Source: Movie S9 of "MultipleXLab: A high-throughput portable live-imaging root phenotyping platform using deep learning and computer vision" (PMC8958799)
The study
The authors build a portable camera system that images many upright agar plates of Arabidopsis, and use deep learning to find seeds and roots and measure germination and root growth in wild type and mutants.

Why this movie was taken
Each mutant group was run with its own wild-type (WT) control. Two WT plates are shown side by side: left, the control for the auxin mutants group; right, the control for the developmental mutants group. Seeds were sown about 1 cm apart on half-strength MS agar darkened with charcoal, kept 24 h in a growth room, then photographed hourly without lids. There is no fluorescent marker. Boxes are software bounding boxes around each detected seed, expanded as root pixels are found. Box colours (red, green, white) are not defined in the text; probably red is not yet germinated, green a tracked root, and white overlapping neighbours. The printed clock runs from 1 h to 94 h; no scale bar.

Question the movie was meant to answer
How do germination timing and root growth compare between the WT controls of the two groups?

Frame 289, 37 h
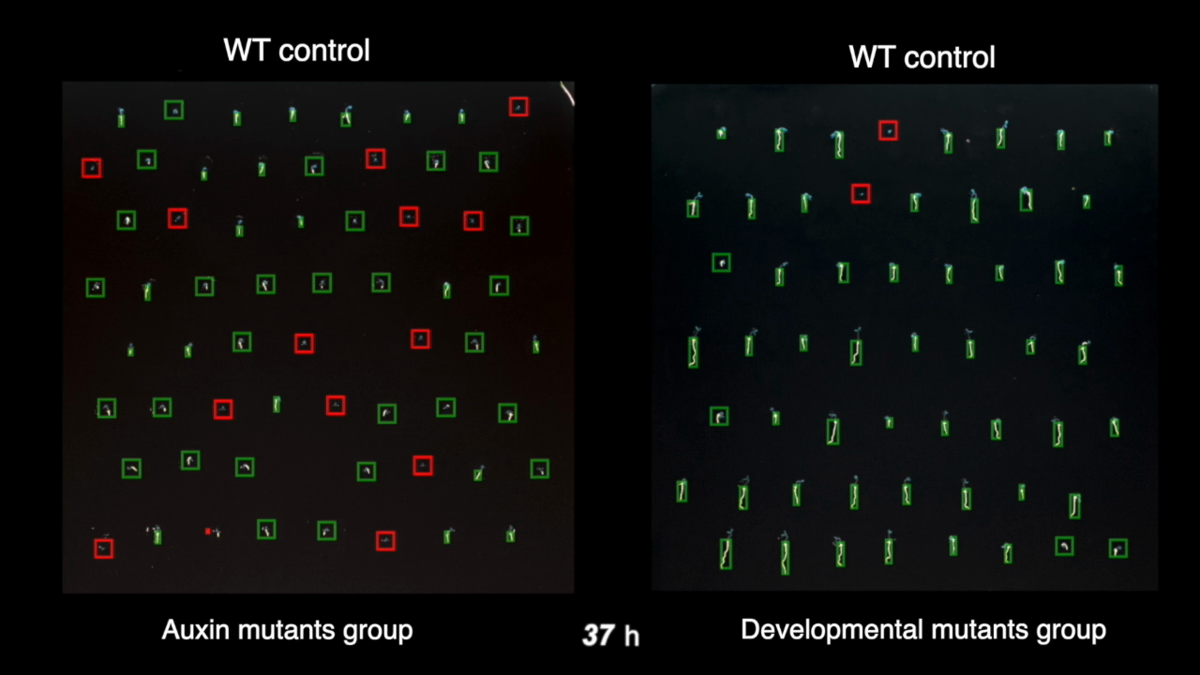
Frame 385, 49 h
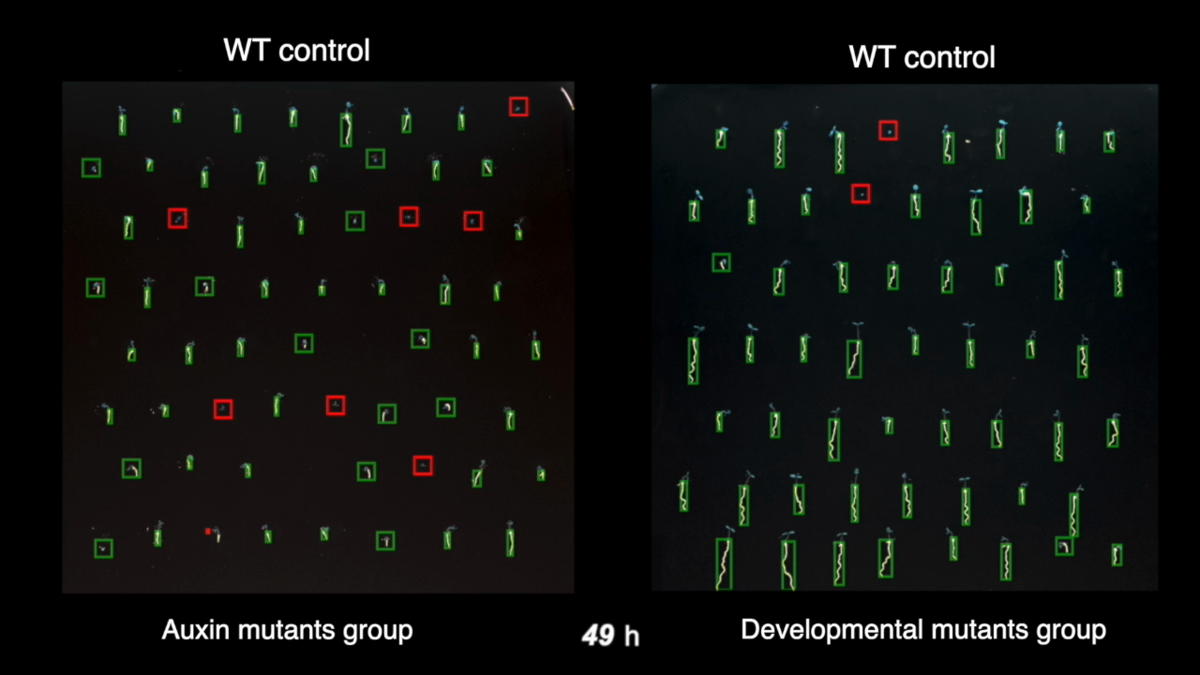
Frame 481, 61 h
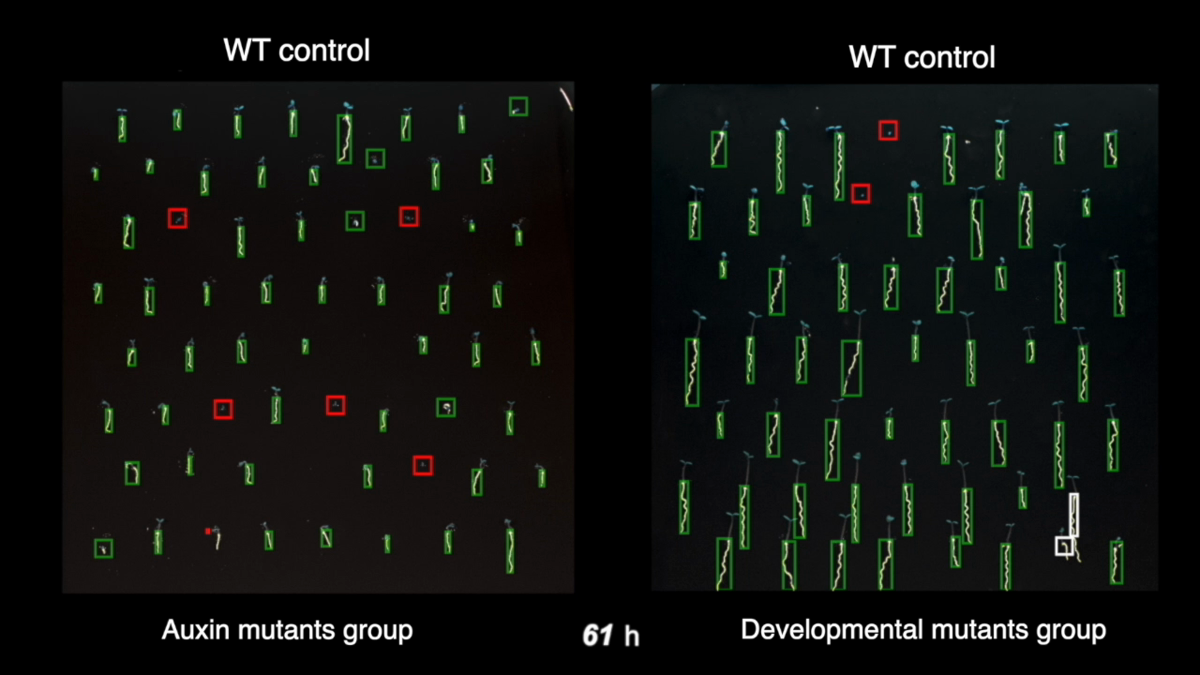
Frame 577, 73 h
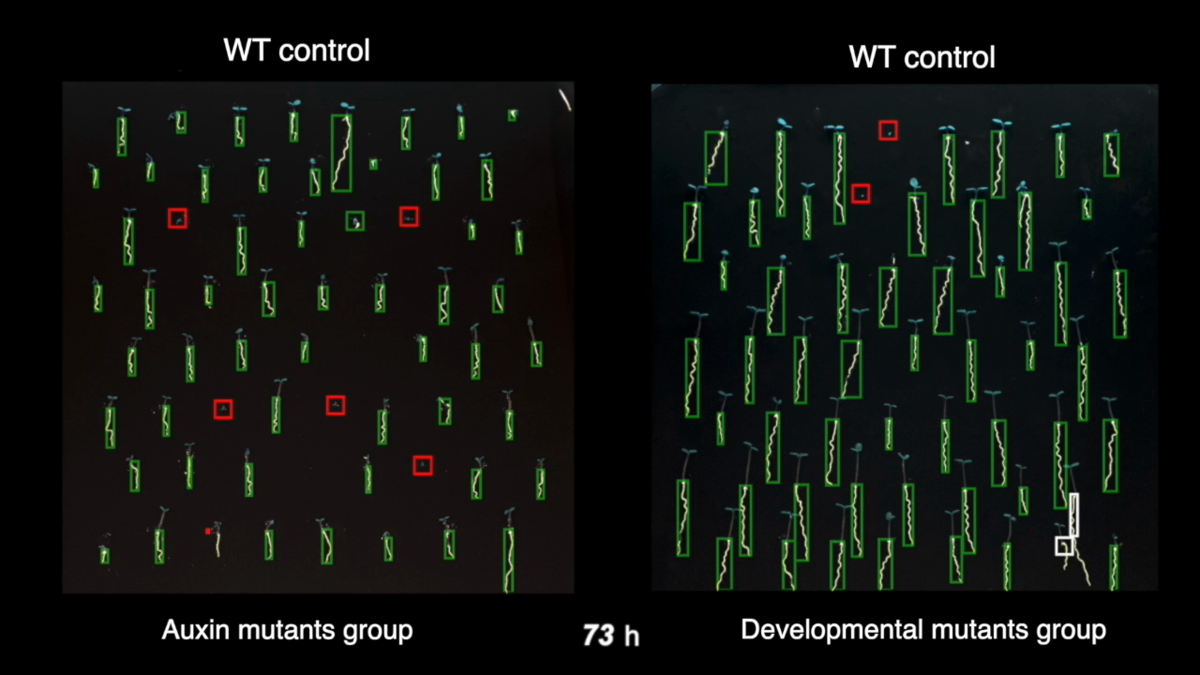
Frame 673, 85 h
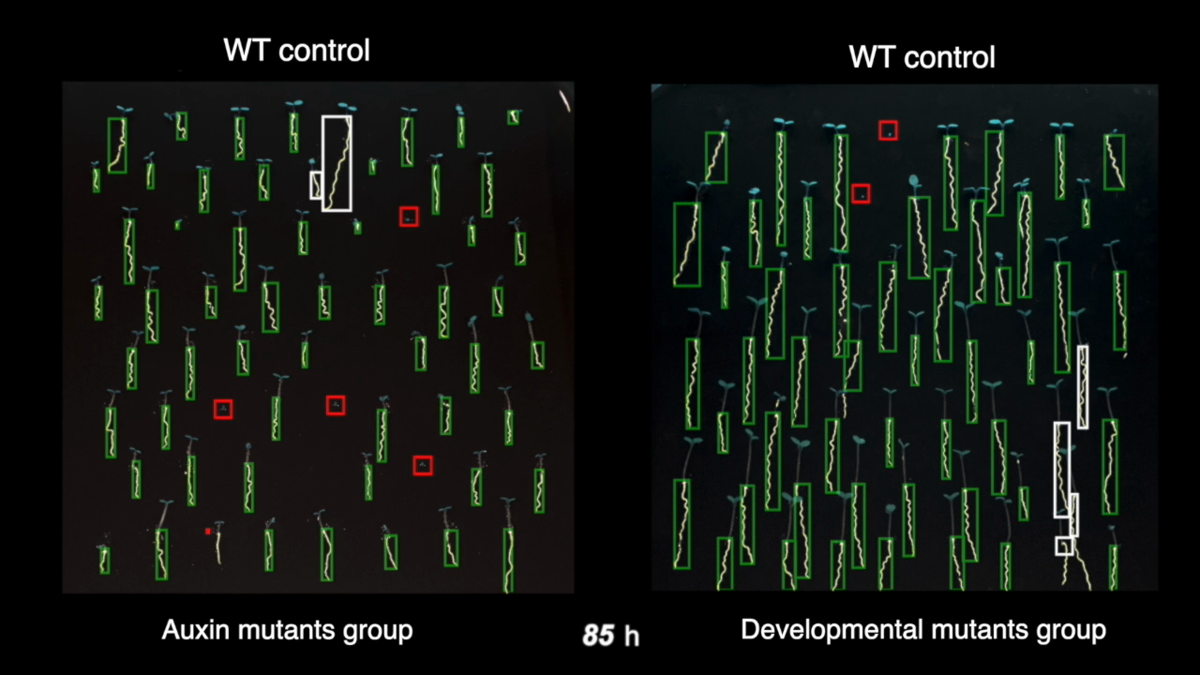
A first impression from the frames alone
A roughly daily growth rhythm shared by root and shoot, whose troughs may not fall exactly together on the two plates. Seen: extension in the developmental group dips near 37, 62 and 88 h, and hypocotyls broadly follow. The auxin group dips near 60 and 83-85 h. Seedlings that emerged many hours apart still slow together, so root age does not set the rhythm. Trough spacing on the developmental plate is nearer 25-26 h, while the two peaks (53 and 73 h) are about 20 h apart, so the waveform is uneven. Established: Arabidopsis roots show daily growth oscillation. Inference: root and shoot moving in phase suggests a common driver such as temperature, light or carbon supply. A real phase offset between plates would argue against one shared light switch. Hourly sampling and few cycles leave the offset uncertain. It also means short-window growth rates depend on the time of day at which they are taken.

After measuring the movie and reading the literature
Seedling roots and stems grow in daily pulses
On two wild-type Arabidopsis plates, most tracked roots slowed about once a day and seedling stems broadly followed, as is already known for this plant; timed lights are the likely but untested cause.

What cannot be tested comes first: no lights record, temperature log or constant-light plate is available, so the cause of this rhythm is inferred.

What is seen is that seedlings on these two wild-type plates do not grow steadily. I followed the tips of 49 roots on the developmental plate and 47 on the auxin plate. The developmental mean falls from 0.91 px/h at 30 h to 0.57 at 39 h, climbs to 1.52 at 54 h, falls to 0.92 at 63 h, recovers, and falls again by about 85 h. On the auxin plate the first dip is faint; later dips lie near 60 and 84 h. Roots slower at the dip than at both flanks number 27/29 and 24/33 on the developmental plate, 26/43 and 29/42 on the auxin plate. The windows came from the mean curve, so these counts are descriptive. Auxin roots are less aligned (R 0.53 against 0.86).

Root age does not seem to set the rhythm: by eye, developmental cohorts that emerged about 10 h apart dip within a few hours of each other. Hypocotyls, from 41 and 22 seedlings, broadly follow, although daily cotyledon movement could contribute. Roots and hypocotyls extend in opposite directions, so drift cannot explain both; auxin drift does exaggerate the 84 h dip. Image steps are regular around the first two dips but irregular near 83-87 h. The reported 20 h between peaks is not firm, as the second root peak is a 70-78 h plateau.

The likeliest explanation is ordinary. The Methods state an 18/6-h lighting cycle (the Discussion says 16/8). Light, clock, carbon supply and lamp warmth cannot be separated.

The plate offset is 2 h in roots (CI 1-3) and unresolved in hypocotyls. Run lengths differ between groups, suggesting separate runs, so hour 1 need not be the same time of day. The offset alone does not argue against a light switch. In Movie S8 the WT is the same developmental plate; the one independent plate, aux1, dips clearly near 40 h and weakly near 58 h, a partial repeat.

Fig. 7C already plots the rhythm; Fig. 10C hints at it, and Figs 8C and 9C show less. The passages read do not comment. Figs 5 and S10 were not seen. ChronoRoot measured the daily root rhythm with a continuous-light comparison, and a review covers both organs. What is left is a caution: growth rates over windows shorter than a day depend on when they are taken.

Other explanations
1. Temperature or humidity cycle, alone or tied to the lamps (about 13% as main cause). For: root growth responds to temperature and light. Against: nothing direct; no log is published.

2. Imaging artefact (about 4% for the rhythm as a whole; more for the late dips). For: irregular steps near 83-87 h, auxin image jumps near 78-81 h, auxin drift of 1.75 px, unvalidated hypocotyl tracker, possible cotyledon movement. Against: regular steps around 37 and 62 h, developmental drift 0.25 px, and roots and hypocotyls extending in opposite directions yet slowing at similar times.

3. Developmental stage, e.g. end of seed reserves (about 3%). Against: developmental cohorts about 10 h apart dip at similar clock times (by eye). It may shape the trend.

4. True biological phase difference between seed batches, as cause of the offset only (about 15%). For: the auxin WT is delayed and the authors blame the seed batch; S8 shows aux1 and developmental WT on one printed clock, and their second dips differ (58 vs 62 h). Against: clock zero may differ between runs, and aux1's first dip is not earlier than WT's (40 vs 36 h).

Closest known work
Nearest: PMC8290196 ChronoRoot (opened): automated imaging of Arabidopsis finds 1/24 h and 1/12 h components of main-root growth speed under 16/8 h light, with the daily oscillation blurred in continuous light. Same: device type and daily root rhythm. Differs: 14 days analysed, no hypocotyls in the passages read.

PMC9664226 (opened): review summarising Yazdanbakhsh 2011 and others. Arabidopsis root diel rhythm under short and long days, maintained in constant light or darkness, altered in elf3/elf4; hypocotyls elongate mainly in the second half of the night. Same: both organs oscillate daily. Differs: about 10-11 d plants, known lights, distinct organ phases.

PMC3573902 GROWMAP-plant (opened): tobacco leaf and root together; lighting the roots makes root growth rhythmic, shaded roots are steady. Differs: species, leaf instead of hypocotyl.

PMC4056538 (not opened; abstract): seedling growth peaking at the end of the night in short days.

PMC9370364 (not opened; abstract): sunflower hypocotyl rhythm.

Left as new: only near-coincident root and hypocotyl pulses in very young, lit seedlings, not established here.

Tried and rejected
Total root area and skeleton counts showed the dips but mix germination with growth, so were replaced by per-root tip depth. Skeleton length per root was too noisy because boxes break the mask. A first per-seed script failed.

Against or indecisive: periods from 22 to 25 h fit almost equally; the auxin period is barely better than a slow trend; the auxin 37 h dip is weak; windowed minima at 90-91 h on both plates are edge effects and were discarded; the developmental plate shows no recovery after its last fall; auxin drift steps exaggerate the 84 h dip; the hypocotyl offset is indeterminate; root-hypocotyl lag changes sign between plates; aux1's first dip is later than WT's while its second is earlier; plate brightness gave no obvious lights-on signal. No test with a known shift was run for the drift or hypocotyl trackers.

